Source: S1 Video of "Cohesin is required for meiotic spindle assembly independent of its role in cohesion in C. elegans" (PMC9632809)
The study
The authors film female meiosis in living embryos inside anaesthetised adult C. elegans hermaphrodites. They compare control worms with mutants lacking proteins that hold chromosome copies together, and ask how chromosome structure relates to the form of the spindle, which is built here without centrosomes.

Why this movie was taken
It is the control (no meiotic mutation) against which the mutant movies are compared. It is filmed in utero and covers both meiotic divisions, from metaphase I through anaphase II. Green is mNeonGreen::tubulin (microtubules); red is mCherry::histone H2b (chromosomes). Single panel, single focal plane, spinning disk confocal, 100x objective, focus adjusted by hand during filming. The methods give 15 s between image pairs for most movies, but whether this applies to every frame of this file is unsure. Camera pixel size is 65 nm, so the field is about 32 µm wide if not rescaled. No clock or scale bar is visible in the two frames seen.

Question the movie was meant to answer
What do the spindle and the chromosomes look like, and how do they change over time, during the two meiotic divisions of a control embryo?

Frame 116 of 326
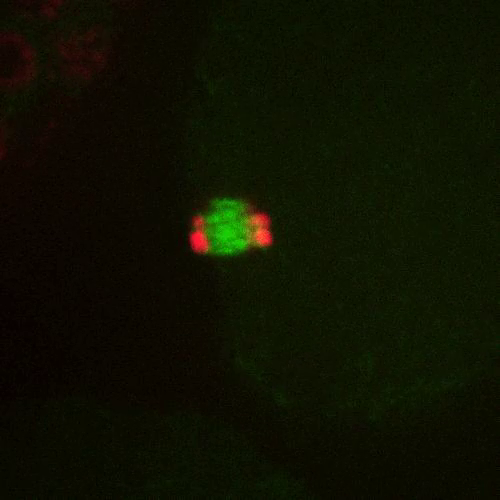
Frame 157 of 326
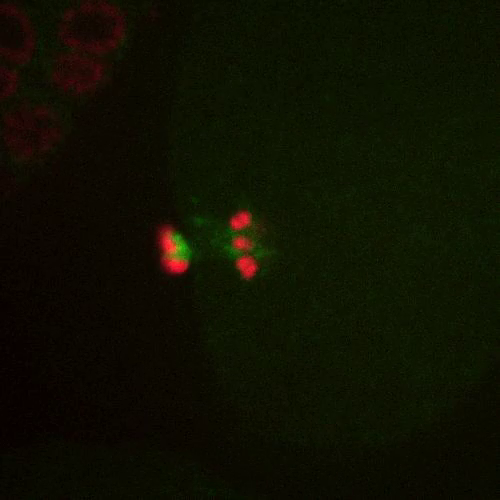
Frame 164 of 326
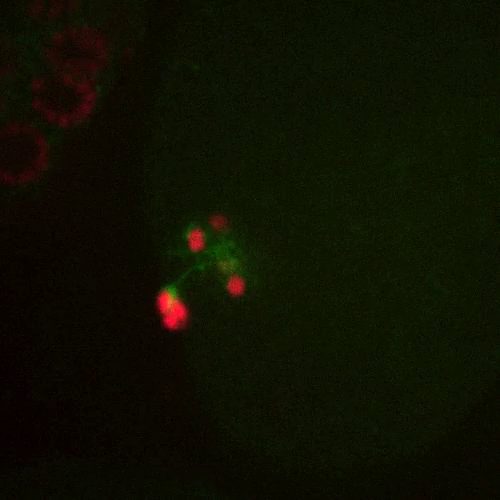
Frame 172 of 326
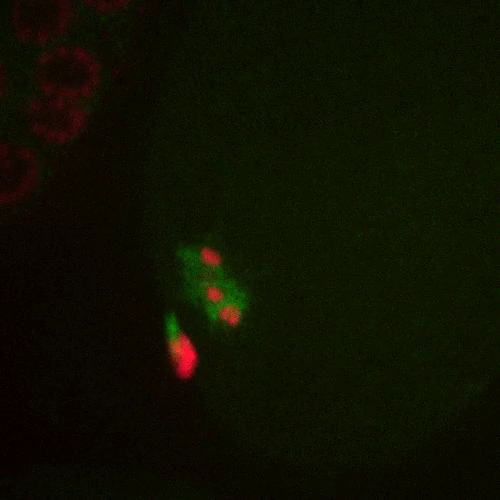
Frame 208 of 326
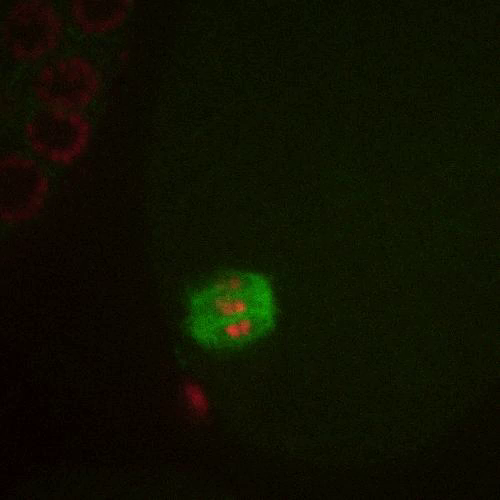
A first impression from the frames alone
The first polar body inherits most of the central-spindle tubulin and later loses it abruptly. Frames show the column break unevenly: by frame 149 a dense tubulin cap sits against the outer H2b set and only sparse fibres remain on the oocyte side. The cap persists as a wedge to frame 172 and is nearly gone at 177, although the polar body H2b is still sharp. Over the same frames the retained chromosomes gain a spindle. Inference: the cut falls on the oocyte side of the overlap zone, and remnant microtubules stay stable until abscission or until cell-cycle state or tubulin supply changes. An uneven cut would keep old midzone material out of the next spindle.

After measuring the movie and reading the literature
Spindle remnant lingers beside polar body chromosomes
In one normal worm embryo, as the first meiotic division ends, the old spindle breaks up unevenly: a bright cap of tubulin stays beside the discarded chromosomes, fades slowly and then drops quickly while the egg builds its next spindle.

What could not be tested comes first. There is no membrane marker, midzone marker, z-stack or second control embryo, so neither the site of the cut nor the cause of the loss can be decided. The one test of repetition went against the finding: 0 of 2 testable mutant movies show the cap.

At the end of meiosis I the worm oocyte must clear one spindle and build another. In this single control event the old central spindle does not vanish evenly. The column is continuous to about frame 146, then within two or three frames becomes a dense cap against the polar-body chromosomes with sparse fibres on the oocyte side. The green peak travels from 0.6 of the way towards the oocyte to about 0.2.

The claim that the polar body inherits most of the tubulin fails. Its half is never more than 59% and is about half by frame 152; only among bright, compact signal is the cap ahead, at 72%. Focus was moved by hand and favoured the polar body at 147-151. When it returned to the oocyte at 152, the oocyte half recovered from 60k to 90k, though new spindle fibres contribute. The cap survives that control, staying bright with its chromosomes out of focus. I favour uneven disassembly, but weakly: the polar-body half also rises by about a third before the break, which an uneven cut or better focus could explain.

The later loss has two phases: 82k at frame 148 to 24k at 173, then below threshold by 176, with polar-body histone still bright. A thin tail remains at higher gain. The growing oocyte spindle and steady cytoplasm exclude bleaching. A thread joins cap and oocyte side at 163-164; whether its cutting triggers the collapse is inference. Rates are in frames, since the interval is uncertain.

In S4 the polar-body share falls from 0.59 to 0.40, the reverse trend, and S2 keeps more on the oocyte side. S3 cannot test it. Meiosis II in the control fades in place. Mutants and a different division do not refute a control behaviour, but they give it no support.

The source text and Figures 1 and 4 do not discuss it; several other figures were not opened. The nearest paper, on worm spindle tomography, shows microtubule loss and a cortical-half length difference before the break. Mouse midbodies are unequal in the opposite direction. What is left as new is one embryo's cap and its two-phase loss.

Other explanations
1. Ring closes on the oocyte side of the overlap zone (first reader), about 25%. For: the ring is reported to pass the outer chromosome set before constricting; cap tapers towards the oocyte at 152-153; PB-half signal rises. Against: balanced or oocyte-weighted signal before the break. Test needed: membrane plus overlap marker. The cortex estimate jumped between -0.03 and 0.43 of the axis, so the cut cannot be placed.
2. Focus and tilt exaggerate the imbalance, about 35% as the main cause of the unequal totals. For: focus favours the PB at 147-151, and halves are equal at 152-155. Against: compact cap persists when the PB is defocused. The diffuse oocyte signal mixes old and new microtubules.
3. The late fast loss is the wedge leaving focus, about 25% for that part. For: dips at 164 and 171 recover. Against: PB H2b stays sharp at 173-189 and a dim tail is seen in place. Test needed: z-stack.
4. Loss triggered by abscission: fits the thread then narrowing wedge; untestable here.
5. Bleaching: rejected; cytoplasm 23.7 to 22.7 over 155-175 while the new spindle brightened.

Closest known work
Nearest: PMC8225387 (opened): C. elegans meiosis tomograms, microtubules fall from 7011 (early anaphase I) to 1511 and 1306 (late), with more short microtubules in the cortical half, cause unknown. Same spindle and axis; it ends before the break. Left as new: the cap after the break and its slow-then-fast loss, in one embryo.
PMC7571700 (opened): the ring passes the outer pole and outer chromosomes, then constricts; a midbody tube forms. Passages read report no tubulin partition or remnant.
PMC10654508 (opened): mouse telophase I midbody microtubules unequal, but more abundant on the EGG side: same kind, opposite direction.
PMC7760350 (opened): ascidian PB1 midbody remnant appears to stay with the egg.
PMC10775986, PMC11222656, PMC10569601, opened: passages read do not describe a remnant. PMC3201802 (Fabritius 2011) could not be opened, so the most relevant older work is unread.

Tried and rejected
Cortex position from flanking background was unstable, so the cut site is not placed. Saturation, duplicate frames and bleaching checked and excluded. Thresholded cap sums exaggerate the final drop; high-gain views show a dim tail. My first claim that the PB half barely gains was withdrawn: it rises by about a third over 141-147, and the oocyte-side fall is partly focus. Meiosis II was compared by eye only. Searches found no report of this partition in C. elegans.

